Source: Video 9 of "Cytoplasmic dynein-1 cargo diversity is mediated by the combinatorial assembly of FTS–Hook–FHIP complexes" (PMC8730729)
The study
The authors ask how a single microtubule motor, cytoplasmic dynein-1, can carry many different cargos in human cells. They examine Hook proteins (Hook1, Hook2, Hook3), adaptors that can link dynein to cargo, using proteomics, biochemistry and live-cell imaging.

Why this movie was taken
It is one of a set in which each Hook protein is imaged together with a Rab GTPase that marks a membrane compartment. Here, human U2OS cells transiently express EGFP-Rab1A (a small GTPase that acts in ER-to-Golgi traffic) and HaloTag-Hook2 labelled with the JF646 dye. Left panel: Rab1A, grey. Middle panel: Hook2, grey. Right panel: merge, Rab1A green and Hook2 magenta; overlap appears white. Live spinning-disk confocal, a single plane, with triggered acquisition of the two channels, about one image every 0.5 s for about 30 s. The printed clock runs from 0.00 to 29.70 s. Scale bar 5 µm. No drug or knockout is described for these cells.

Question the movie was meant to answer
How are the Hook2 and Rab1A signals distributed relative to each other in the cell, and how does each behave over time?

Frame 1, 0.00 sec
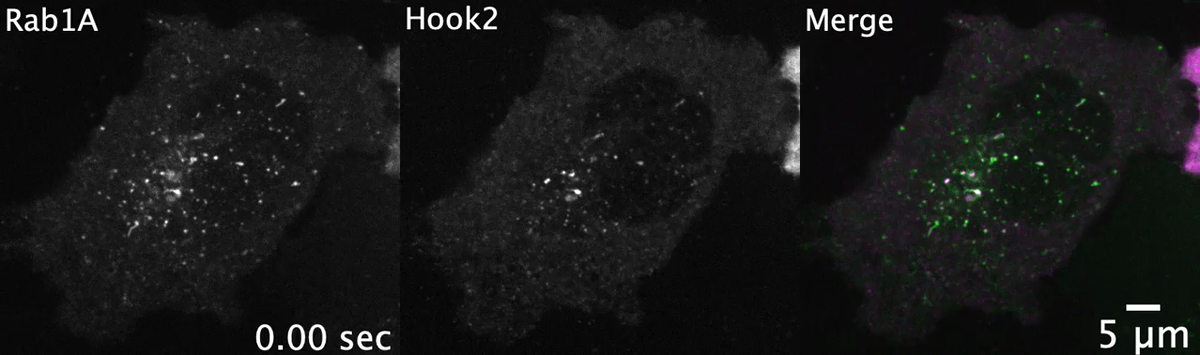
Rab1A is a small GTPase that, when GTP-bound, sits on membranes of the early secretory pathway and recruits effectors for ER-to-Golgi traffic. Carriers on this route are commonly drawn by dynein toward microtubule minus ends, near the centrosome and Golgi. Dynein needs an activating adaptor, and Hook proteins serve as such: the N-terminal half engages dynein and dynactin, and the C-terminal region connects to cargo. The experiment asks whether Hook2 occupies Rab1A membranes and whether the two travel together.

At the start, this cell holds Rab1A on many discrete puncta and a few short tubules, densest beside the nucleus, probably around the Golgi, with others scattered toward the periphery. Puncta lying across the nuclear shadow are presumably on cytoplasm just above or below the nucleus. Most Hook2 is diffuse in the cytosol and excluded from the nucleus, as expected if much of it is not membrane-bound. A smaller pool sits on structures that largely coincide with Rab1A, most strongly in the juxtanuclear cluster and along an elongated carrier over the nucleus. Many Rab1A puncta carry little detectable Hook2, so its loading is uneven. The neighbouring cell expresses far more Hook2. Shared position alone shows neither direct binding nor dynein-driven transport; movement must be judged from later frames.

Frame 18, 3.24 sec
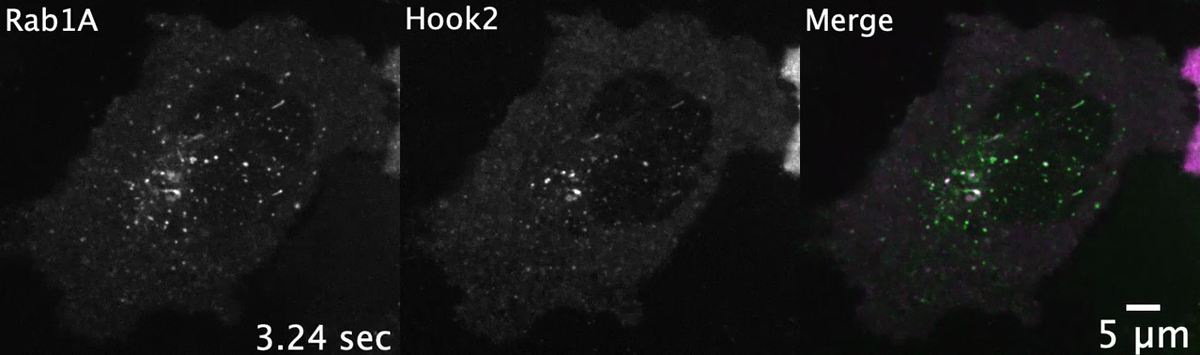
The Rab1A compartment behaves as two populations over these three seconds: a steady juxtanuclear core and a more mobile set of small carriers. The brightest Hook2-positive bodies beside the nucleus keep their positions and intensity, as does the elongated Hook2 carrier at the nearby nuclear margin. Hook2 on a membrane therefore does not by itself mean transport; these structures may be tethered, or their motors inactive or opposed.

On the far side of the nucleus, two Rab1A carriers become slightly longer and thinner, with matching, weaker Hook2 along both, so the proteins share the same membrane as it changes shape. The upper one merely extends its inner end by about half a micrometre. The lower one draws out within the first half second and then travels as a whole, both ends moving inward from the nuclear edge by about 3 µm at roughly 0.9 µm/s, which suits a microtubule motor. Dynein and kinesin cannot be distinguished here. Fainter Hook2 puncta below the core shift or drop out between frames, through movement, leaving the focal plane, or possibly Hook2 unbinding.

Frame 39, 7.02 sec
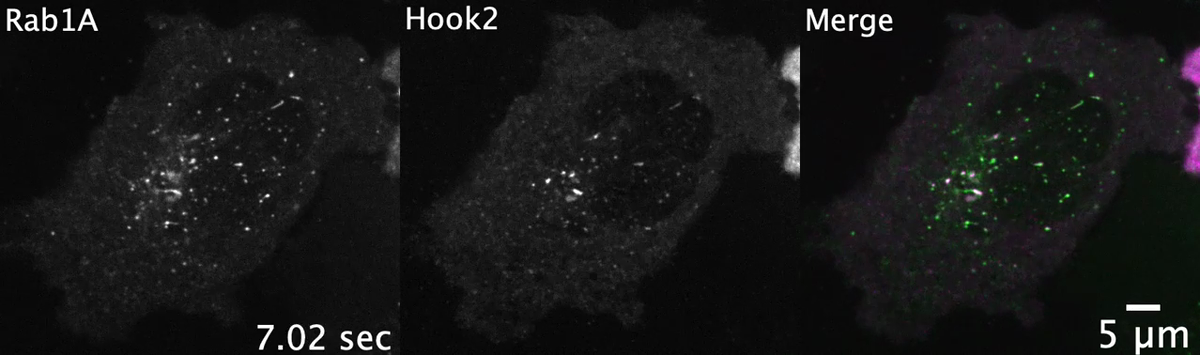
Rab1A membranes that carry Hook2 are being stretched and relocated in short bouts. The lower carrier over the far side of the nucleus continues inward about 2 µm by roughly 5.4 s, near 1 µm/s, until its front end reaches a Rab1A punctum that has sat there since the start. It stalls, and by 7 s most of its Rab1A has gathered at its outer end. The old punctum brightens only while the carrier lies over it, so the two probably touched or overlapped without lasting fusion. The neighbouring upper tubule holds its position throughout, so an elongated shape does not mean ongoing transport.

At the nuclear edge beside it, a Hook2-positive Rab1A punctum appears, waits about a second, then draws out into a tubule and advances inward until it lies nearly end to end with the stationary one. They may share a microtubule; fusion is not resolved. Late in the interval, a brighter double-positive body over the nucleus also elongates toward the juxtanuclear core.

These inward moves suit Hook2-linked dynein, but microtubule polarity and the motors are unseen. The core itself stays put, probably tethered or anchored.

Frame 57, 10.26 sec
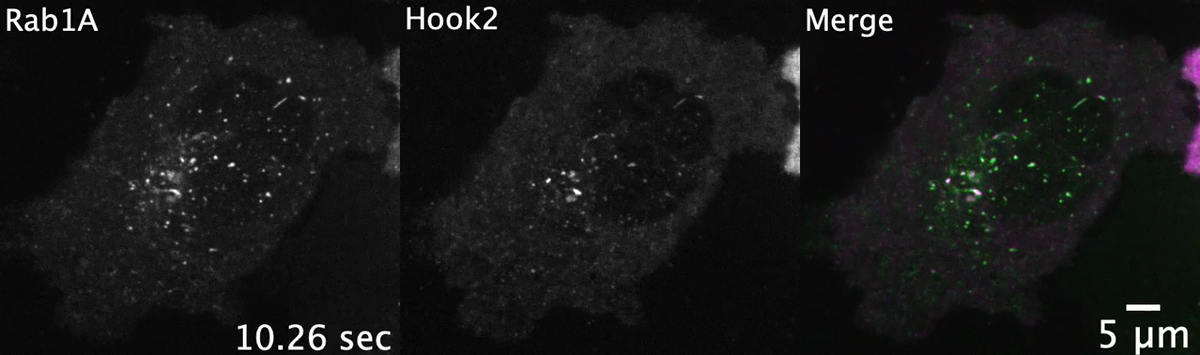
A Hook2-positive Rab1A carrier at the far nuclear edge reverses direction. Having come nearly end to end with the stationary tubule, it rounds up and retreats outward by about 2 µm until 9.7 s, then draws out again and moves back inward more than 1 µm within about half a second. The gap that opened argues against fusion. The brief separation of Hook2 and Rab1A just before the return may reflect movement between the two exposures rather than unbinding.

Because Hook2 remains detectable in both directions, its presence does not dictate inward travel. Opposing motors, such as dynein and a kinesin, could explain the reversal, as could elastic recoil or microtubule movement.

The brighter double-positive body over the nucleus advances about 1 µm toward the juxtanuclear core, then stalls and shortens. At the nuclear margin nearest the core, another shared membrane stretches thin and dims. The brightest core bodies stay put, still consistent with anchoring.

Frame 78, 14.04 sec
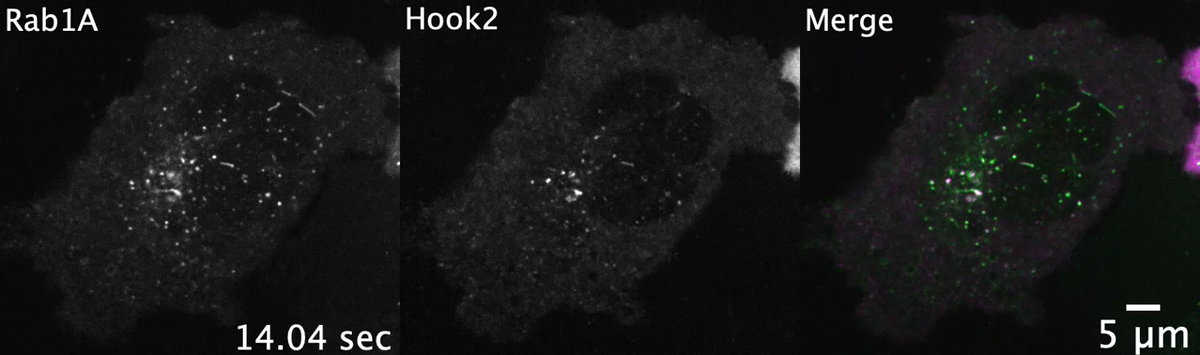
Rab1A carriers with different Hook2 loads now move in opposite directions at the far nuclear edge. A bright Rab1A punctum with only weak Hook2 drifts toward the shared Hook2-Rab1A carrier and by about 11.3 s draws out a thin extension that reaches it. By 12.4 s a Rab1A tubule emerges on the other side. The punctum then shrinks and follows through as the bulbous rear of a long tubule, whose tip runs outward along the nuclear rim at roughly 2 µm/s, while the Hook2-richer carrier creeps the other way and a gap opens. The punctum probably passed over its neighbour, pulled by a kinesin or dynein depending on microtubule polarity; brief fusion and fission remain possible. Fast stretching therefore does not need abundant Hook2.

The double-positive body over the nucleus, stalled until about 13 s, stretches again toward the juxtanuclear core by about 1 µm, its rear nearly fixed. Hook2 extends along it, consistent with pulling at the front against a tether. The neighbouring tubule and brightest core bodies stay put.

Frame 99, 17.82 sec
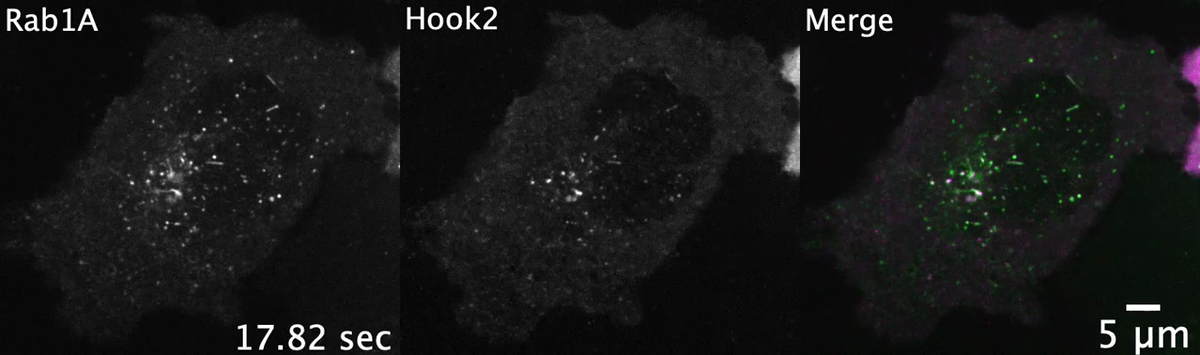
The long, Hook2-poor Rab1A tubule now travels as a whole. Its rear leaves the nuclear rim and follows the tip outward at about 2 µm/s, so it is an independent carrier by now, not a tubule still rooted in the Hook2-richer membrane. The tip slows near 15.7 s, the rear catches up and the tubule shortens. It is faint by 16.7 s and gone by 17.8 s, probably out of the focal plane.

The Hook2-richer carrier keeps creeping the opposite way along the nuclear margin, both ends covering nearly 3 µm while its length stays near 2 µm. The pair could share a track while driven by opposing motors, but neither motor is identified.

Over the nucleus, the double-positive body first creeps forward, then after 16.7 s both its ends shift toward the juxtanuclear core by about 1 µm in a second. Whatever held its rear seems to have yielded, and Hook2 remains along it, which would suit dynein-driven transport. In the core, a thin Rab1A tubule with little Hook2 joins a Hook2-positive body by about 16.7 s, so the core is not wholly static. Its brightest bodies and the bent tubule over the nucleus barely move.

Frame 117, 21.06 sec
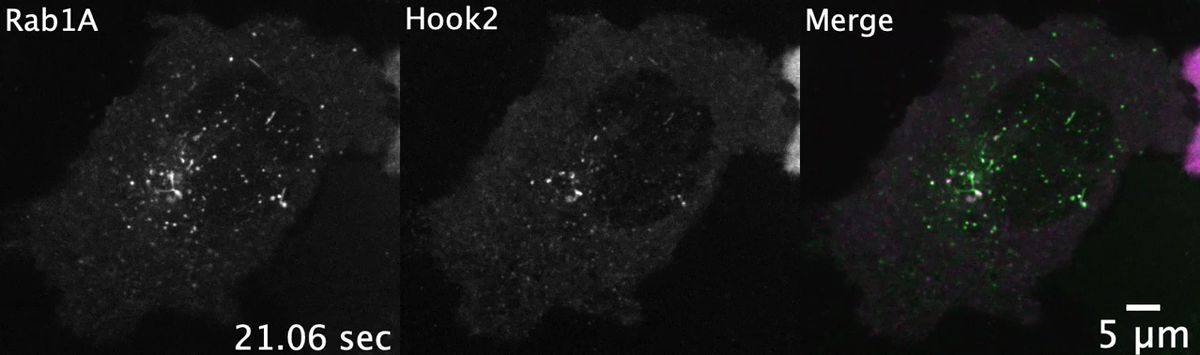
Rab1A carriers loaded with Hook2 keep moving, and one now turns a hairpin, which suggests that membranes can switch tracks. The upper tubule over the nucleus, nearly stationary for most of the movie, holds its line until about 19.4 s. Its bright outer end then bends round onto a steep new path, and at 20.0 s two arms meet at the old end position. Within another half second the rest has threaded through the bend. A motor probably pulled this end onto a crossing microtubule; a sharply bent track is possible.

Where the nucleus lies closest to the cell border, a faint Hook2-rich body appears, brightens as if entering focus, and moves inward about 2 µm. It stops beside two stationary Rab1A puncta, where a tubule draws out sideways; which membrane supplies it is unclear.

The double-positive body over the nucleus slides toward the core and is lost from view by 19.4 s, perhaps merging or defocusing. The thin core tubule shortens into its Hook2-positive body by then, and Rab1A there rises by roughly 40%, as if membrane were delivered. The creeping rim carrier leaves the nuclear margin for open cytoplasm at about 1 µm/s, so not all Hook2-positive traffic heads directly toward the core.

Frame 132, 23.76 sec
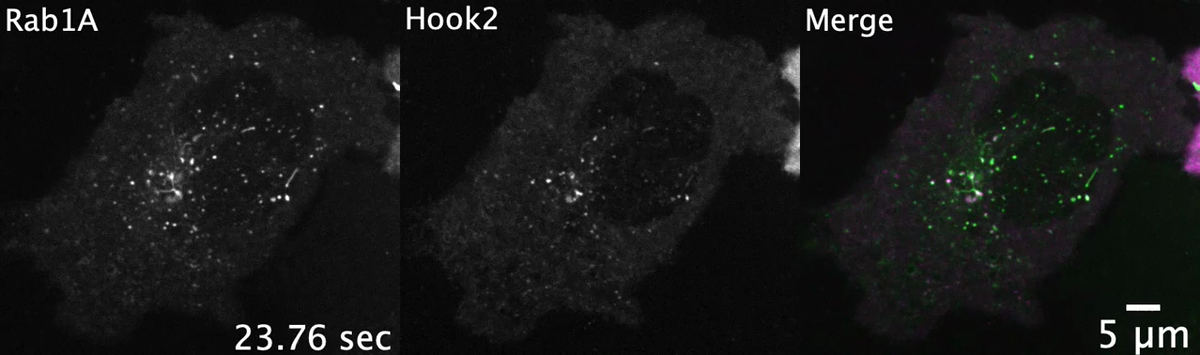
One Rab1A tubule breaks away from the Hook2-rich group at the nuclear edge and runs outward, while a Hook2-lined one over the nucleus runs toward the core. Where the nucleus lies closest to the cell border, the first tubule is joined to the Hook2-rich body until about 21.6 s; by 22.1 s its base lies against the neighbouring stationary punctum. A gap opens by 22.7 s and the tubule runs outward with a bulbous rear, its tip advancing at about 1 µm/s. Hook2 is only faint along it, while the body left behind stays strong in both proteins. This looks like motor pulling followed by fission, and the Hook2-rich body probably supplied the membrane; an independent carrier sliding past is less likely but possible.

Over the nucleus, the tubule that rounded the hairpin swings to a shallow axis and travels toward the core at about 1.4 µm/s, led by the same end as before. Hook2 lines it. It slides clear of a Hook2-poor Rab1A spot that sat there before it arrived and is as bright after it leaves, so the two probably only overlapped. The motor is unidentified.

The carrier beyond the nuclear margin retracts from both ends into a double-positive punctum, as if tension were lost. The core's brightest bodies remain in place.

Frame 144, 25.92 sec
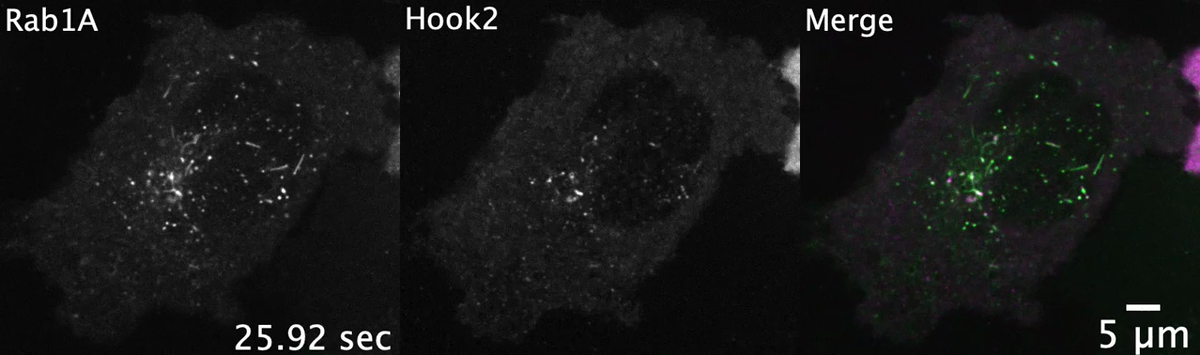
The Hook2-lined tubule over the nucleus makes a U-turn led by the same end that led it round the earlier hairpin, so it probably follows a bent or crossing track rather than switching motors. Its leading end stops heading toward the core and curves sharply by 24.3 s. The rest of the tubule threads round behind it, and after 24.8 s it heads back toward the far nuclear edge at roughly 2 µm/s. Hook2 stays along it throughout. Pulling seems concentrated at one end, and direction relative to the core does not establish microtubule polarity, so its earlier inward run cannot be assigned to dynein.

At the far nuclear edge, the Hook2-poor tubule continues outward at about 1 µm/s. Another Rab1A carrier with weak Hook2 crosses its tip and slides inward at a similar speed; the widening gap favours crossing tracks over lasting fusion.

The Hook2-rich body left behind elongates after 25.4 s, then breaks into spots with different Hook2 content, suggesting fission or separation of clustered membranes. The core's brightest bodies remain in place.

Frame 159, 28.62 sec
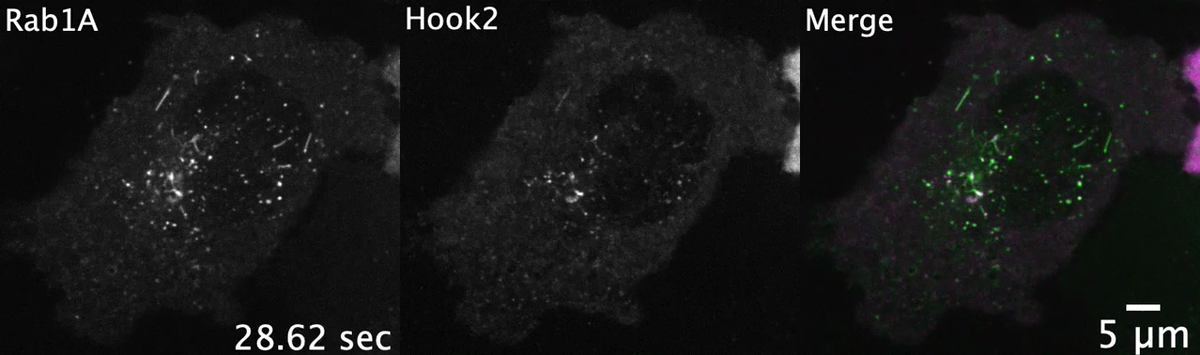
The Hook2-lined tubule over the nucleus continues outward from its U-turn at about 2 µm/s until 27.5 s, then slows nearly to a halt. It bends as it goes, one end leading and the rest following, which strengthens the idea of a curved or crossing track. Hook2 stays along it, so the slowing does not require Hook2 loss; the motor may meet an opposing motor, an obstacle or a tether.

Beside the core, the elongated Hook2-positive membrane at the nuclear margin, quiet for most of the movie, sends out a branch with Hook2 along it after about 26 s, while its bright body stays in place. Rab1 tubules in dynamic continuity with rounder bodies are known from other cells [PMC6182704].

In open cytoplasm beyond the nucleus, a Rab1A tubule with faint Hook2 grows from roughly 2 to 4 µm after 26.5 s. Its tip advances at about 1 µm/s toward the core side of the cell while its rear holds, as expected for pulling against a tether.

At the far nuclear edge, the Hook2-poor tubule still runs outward at just over 1 µm/s. The weakly Hook2-positive carrier that crossed it stops sliding: its inner end retracts about 1 µm toward an almost fixed outer end, suggesting lost pull. The brightest core bodies remain in place.

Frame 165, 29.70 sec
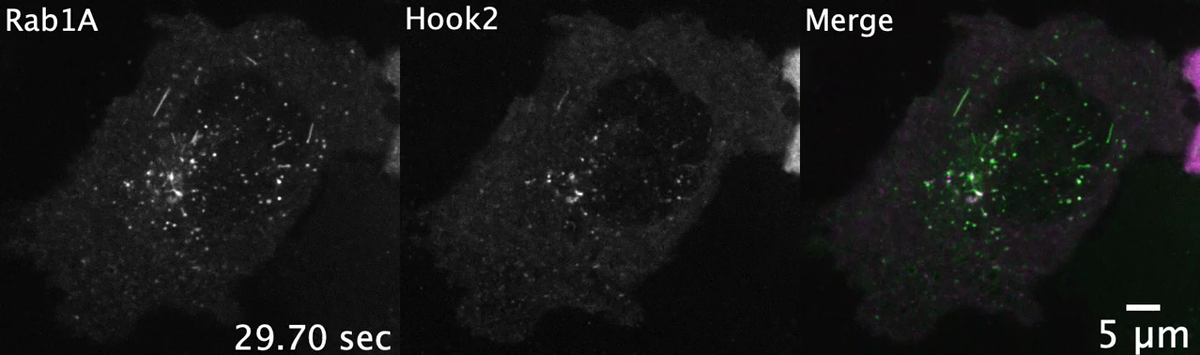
The Rab1A compartment ends the movie still mixing running, stretching and stalled carriers, and Hook2 load does not sort them. At the far nuclear edge, the Hook2-poor tubule moves as a whole by about 1.4 µm in the last second at nearly constant length, so one or more motors are still engaged. Over the nucleus, the Hook2-lined tubule stays halted after its U-turn with Hook2 still along it, so stalling still does not require Hook2 loss.

In cytoplasm beyond the nuclear margin, the double-positive carrier that had earlier collapsed straightens and lengthens again to about 2 µm within half a second, then holds, suggesting a brief new pull on the same membrane. The longer tubule with faint Hook2 keeps stretching, its tip gaining about 0.9 µm while its rear holds. Beside the core, the Hook2-positive branch shortens back toward its parent body.

The bright core bodies have stayed within about half a micrometre of their starting places for 30 s. Hook2 thus shares many Rab1A membranes, mobile and anchored, but these images cannot show whether it drives their movement; a Hook2 knockout or dynein inhibition could test that.

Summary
Rab1A marks membranes of the early secretory pathway, where opposing microtubule motors commonly move carriers. Hook2 can activate dynein and could link it to such membranes. In this cell, Rab1A occupies a dense juxtanuclear cluster, probably around the Golgi, plus scattered puncta and tubules. Hook2 is mostly cytosolic, with a smaller pool on some of these membranes.

The brightest core bodies stay within about half a micrometre from 0 to 29.70 s, while the carriers stretch, run, stall and shorten. A double-positive carrier at the far nuclear edge reverses direction by 10.26 s. From about 12 to 16 s a Hook2-poor tubule, drawn out of a bright punctum, runs outward at roughly 2 µm/s. A Hook2-lined tubule over the nucleus rounds a hairpin after 19.4 s, runs toward the core, makes a U-turn near 24.3 s led by the same end, and halts after 27.5 s. Another tubule separates from a Hook2-rich group near 22.7 s and runs outward. Motor pulling against tethers probably explains much of the stretching, but neither motors nor microtubules are visible.

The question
The movie answers the distribution question clearly for this cell and the behaviour question partly. Of the 30 brightest Hook2 spots, about 86% lie within 0.45 µm of a Rab1A spot, against 17% when the positions are shifted as a chance control. The reverse is not true: only about a quarter of Rab1A spots carry clear Hook2. Overlap includes the core and several tubules. In the companion Rab1A movies, one cell each, the same measure was near chance for Hook1 (24% against 19%) and intermediate for Hook3 (41% against 13%), which argues that Hook2's overlap is specific and not leakage between channels.

Both proteins stay put on core bodies and move together on some tubules; Hook2 lines the tubule over the nucleus through its turn and halt (23.76–28.62 s). Hook2-poor Rab1A tubules also move fast (14.04–17.82 s), so abundant Hook2 is neither required nor sufficient for movement. One cell, expressed proteins and one focal plane cannot show direct binding, Hook2 exchange or dynein dependence.

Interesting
1. Hook2 may be unevenly distributed along a continuous Rab1A membrane. Near 22.7 s a Hook2-poor tubule leaves a Hook2-rich body, which could mean that Hook2 is sorted or retained at fission. Confidence is low to moderate, because the tubule's base also touched a neighbouring punctum and touching membranes look similar. Faster super-resolution imaging with a membrane cargo marker could test continuity.

2. One end of a Hook2-lined tubule leads it through two sharp turns, near 20 and 24.3 s. Pulling may be concentrated at that end, which switches to crossing microtubules or follows bent ones. The turns are clear; their cause is uncertain. The motor need not be dynein: the related adaptor HOOK3 can bind dynein and the kinesin KIF1C together in vitro [PMC11996680], and whether Hook2 does so is not shown here. Imaging labelled microtubules and a plus-end marker would show the track and its polarity.

3. The most Hook2-rich core bodies keep their places for 30 s, yet their membrane is not inert. A thin Rab1A tubule with little Hook2 shortens into one of them at 18.4–19.4 s and its Rab1A rises by roughly 40%, while another body splits into smaller Hook2 spots after 26.5 s. Hook2 could help hold receiving membranes near the centrosome, or await motor activation. The fixed positions are clear, but delivery is probable only and any Hook2 role is a guess. Endogenously tagged Hook2 with Golgi and centrosome markers, Hook2 photobleaching, and acute Hook2 depletion or dynein inhibition could test this.

